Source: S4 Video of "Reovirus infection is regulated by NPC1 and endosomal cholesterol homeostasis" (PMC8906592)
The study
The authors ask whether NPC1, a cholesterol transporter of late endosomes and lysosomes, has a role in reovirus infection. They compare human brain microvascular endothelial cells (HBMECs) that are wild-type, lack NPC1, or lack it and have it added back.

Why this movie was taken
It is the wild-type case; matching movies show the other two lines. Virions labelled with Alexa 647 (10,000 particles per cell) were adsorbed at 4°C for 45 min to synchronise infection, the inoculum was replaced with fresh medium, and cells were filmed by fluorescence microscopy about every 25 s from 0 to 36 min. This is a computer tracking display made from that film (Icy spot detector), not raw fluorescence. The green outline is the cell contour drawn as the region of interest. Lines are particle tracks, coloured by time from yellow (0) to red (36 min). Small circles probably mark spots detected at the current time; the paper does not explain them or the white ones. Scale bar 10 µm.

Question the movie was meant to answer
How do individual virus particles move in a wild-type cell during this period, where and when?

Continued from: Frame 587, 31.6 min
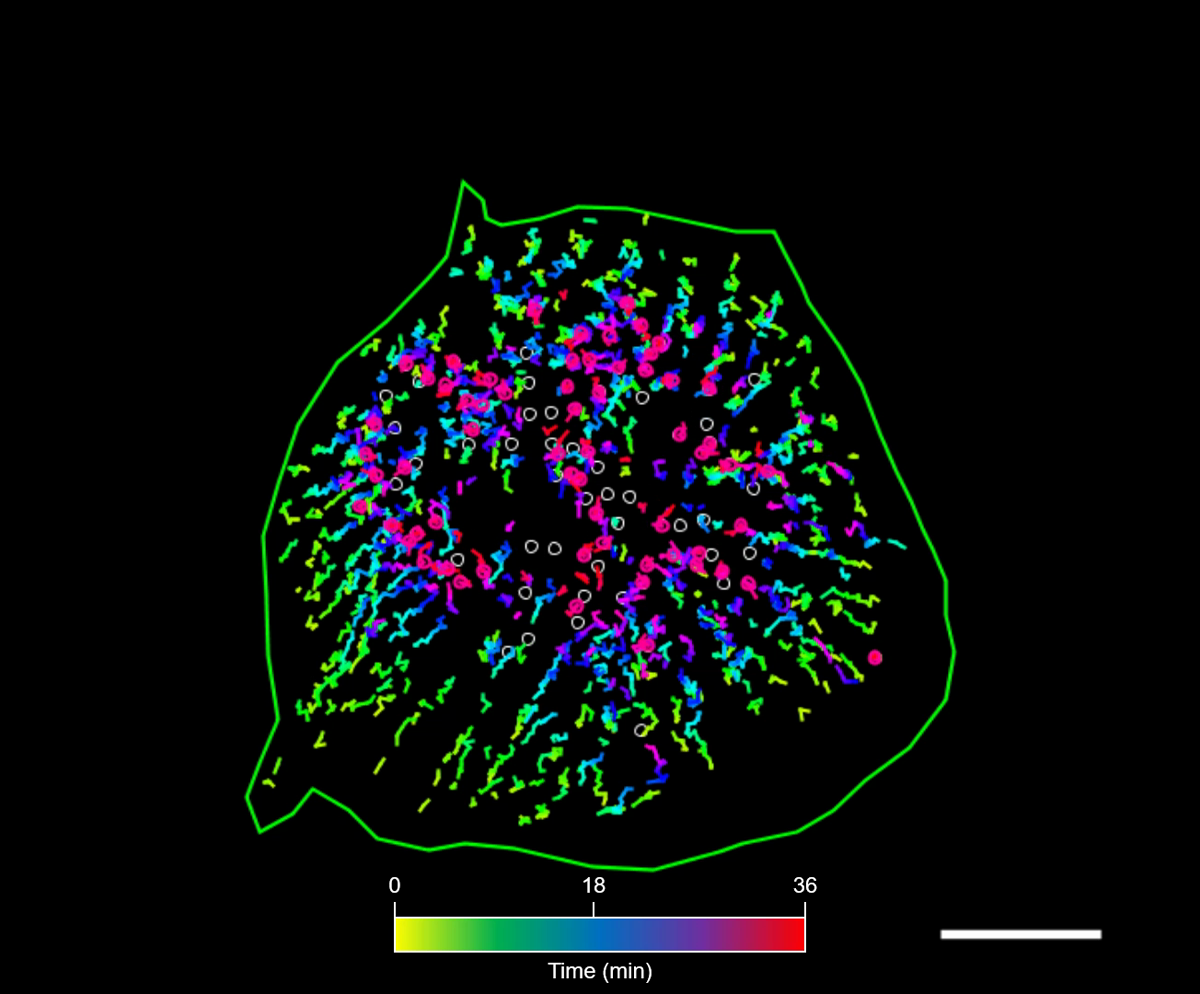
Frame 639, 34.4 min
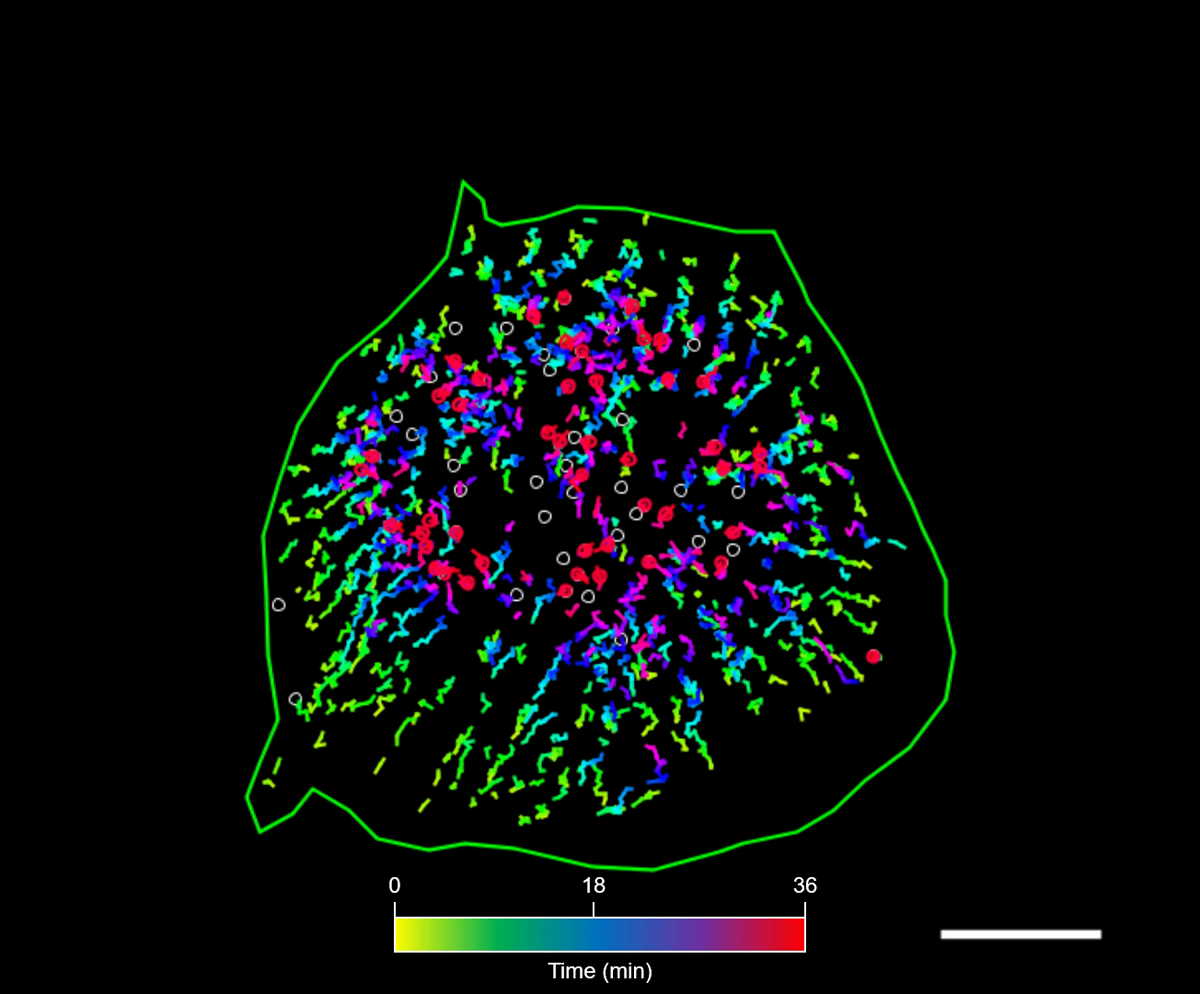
The cell now reels in one late straggler from beyond its contracted body, the clearest directed journey so far. The outermost lower-margin virus, followed since 31.6 min only as successive unlinked spots, starts nearly 4 µm outside the granular cytoplasm. It gains about 0.5 µm in the first minute, then roughly 1.1 to 1.7 µm in each following minute, along an almost straight path of about 6 µm that ends at the body's edge. Images now come once a minute on the clock of the same cell's raw film (S1 Video), so it speeds up from about 9 to about 30 nm/s. That matches retrograde actin flow carrying surface-bound papillomavirus on filopodia and retraction fibres, about 2 µm/min (PMC2518865), and is far below the 0.9 µm/s of dynein-driven reovirus in axons (PMC7065821). It probably rode a thin sheet or fibre back to the cell, still outside; without markers a pausing endosome is not excluded. No track covers this journey, so the drawn tracks underrepresent directed transport.

Most belt viruses still tracked shift little over these 5 min, and the far-right virus stays fixed. Fewer particles are tracked, as expected with one-minute steps and with tracks harder to complete near the film's end, so this does not show uncoating. Two unlinked spots newly marked in the cleared left zone have no visible fluorescence in the raw film and may be false.

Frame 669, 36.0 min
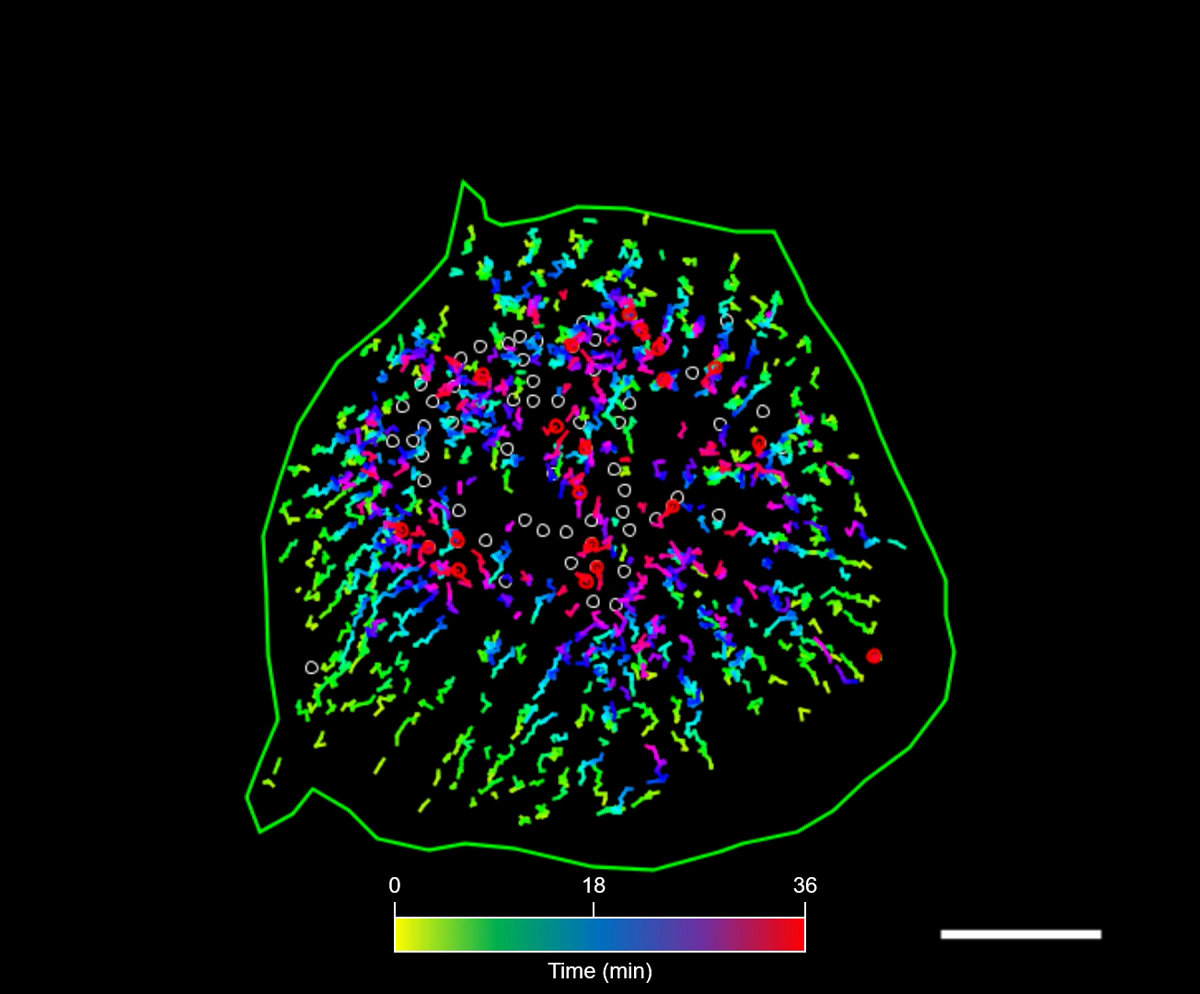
The cell ends the film with its virus around and increasingly inside a compact, contracted body. Viruses tracked to the end mostly shift about 0.2 to 0.6 µm in the last 3 min, and the far-right virus never moves. One unlinked left-zone spot, missing in one frame, may advance about 2 µm inward (roughly 12 nm/s), but the raw film of the same cell (S1 Video) shows no fluorescence there, so it is doubtful. The lower-margin straggler probably continues inward, but then cannot be told from neighbouring spots.

Tracked particles fall by about half while unlinked spots rise, abruptly in the upper left at the end. The raw film shows that much of the virus signal now forms bright, hazy patches beside and above the nucleus, and fluorescence over the inner cell rises by about a quarter in these 3 min. Part of the switch is therefore virus crowding into patches the detector cannot resolve, and part is tracks running out of film; neither is evidence of uncoating. Patches there fit endosomes gathering near the nucleus, although a rounder, thicker cell also stacks more virus in projection.

In this wild-type cell, contraction of the cell body thus gathers virus first, and deeper accumulation comes late. Uptake, late-endosome arrival and core release, where NPC1 might matter, are not reported here.

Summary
Reovirus bound in the cold to a wild-type endothelial cell was gathered inward, slowly and unevenly, largely because the cell itself contracted. Brightfield of the same cell (S1 Video) shows its granular body shrinking from about 1,200 to 480 µm² under a drawn outline that never changes. At 0 min virus lay mainly in a broad outer zone, and by 1.2 min had barely moved. From about 2 to 12 min, virus behind the pointed lower corner and lower margin moved inward, mostly below 20 nm/s, as the cytoplasm there withdrew. The upper margin mostly jittered until about 17 min. By 23.5 min virus formed a belt along the rim of the contracted body. Until about 27 min it kept nearly the same position relative to that rim; afterwards some moved deeper, and hazy fluorescence built up near the nucleus.

From other work, reovirus is endocytosed, travels along microtubules, and meets cathepsins in late endosomes that remove its outer capsid before core release (PMC7065821). Here the early shift is probably virus on or just under a retracting surface. The late shift within the body fits endosomes gathering near the nucleus, but neither is labelled.

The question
The movie answers this partly. Virus moves mostly centripetally, earliest behind the lower margin (0.0 to 12.1 min), then settles around the centre (23.5 to 36.0 min). Individual particles also jitter, pause or move sideways. The far-right virus hardly moves throughout and ends about 11 µm outside the cell body, so stage drift cannot explain the shift; it is probably stuck to the substrate.

Times above are display labels. The raw film's clock runs to 38.8 min, pauses for about two minutes just before 10.3, 20.7 and 31.0 min, and then steps once a minute, so apparent fast steps there are not fast. Tracks break, sampling hides brief runs, and many central detections coincide with little fluorescence. The late loss of tracks reflects slower filming, crowding and the film's end. Uptake, endosome identity and uncoating are not shown. The matching NPC1-deficient and add-back films, one cell each, also end with virus near the nucleus, so these films alone do not define NPC1's role.

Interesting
The cell withdraws its lower-left margin well before its upper one, and virus follows the same order. I am fairly sure that retraction and virus movement go together, unsure what starts it: rewarming, illumination or heavy virus load are possible. Filming cells without virus in the same way, and tracking virus relative to the moving edge, would test it.

A late straggler outside the cell body speeds up from about 9 to 30 nm/s and covers about 6 µm in a nearly straight line by 34.4 min. This matches surface transport by retrograde actin flow (PMC2518865) better than a dynein run. Confidence is moderate, because separate spots were joined. Myosin II inhibition and an outside-only virus stain would test it.

Fluorescence over the inner cell roughly triples between about 22 and 39 min on the raw clock, while fewer particles are tracked. It could be virus crowding into perinuclear endosomes, or a rounder cell stacking virus in projection. Confidence is moderate; optical sections with Rab7 and LAMP1 would separate these.

The lower-right margin holds almost no detected virus even at 0 min, where brightfield shows a thin, nearly featureless zone. A thin sheet may bind little virus, or the outline may be drawn too wide. Confidence is low.

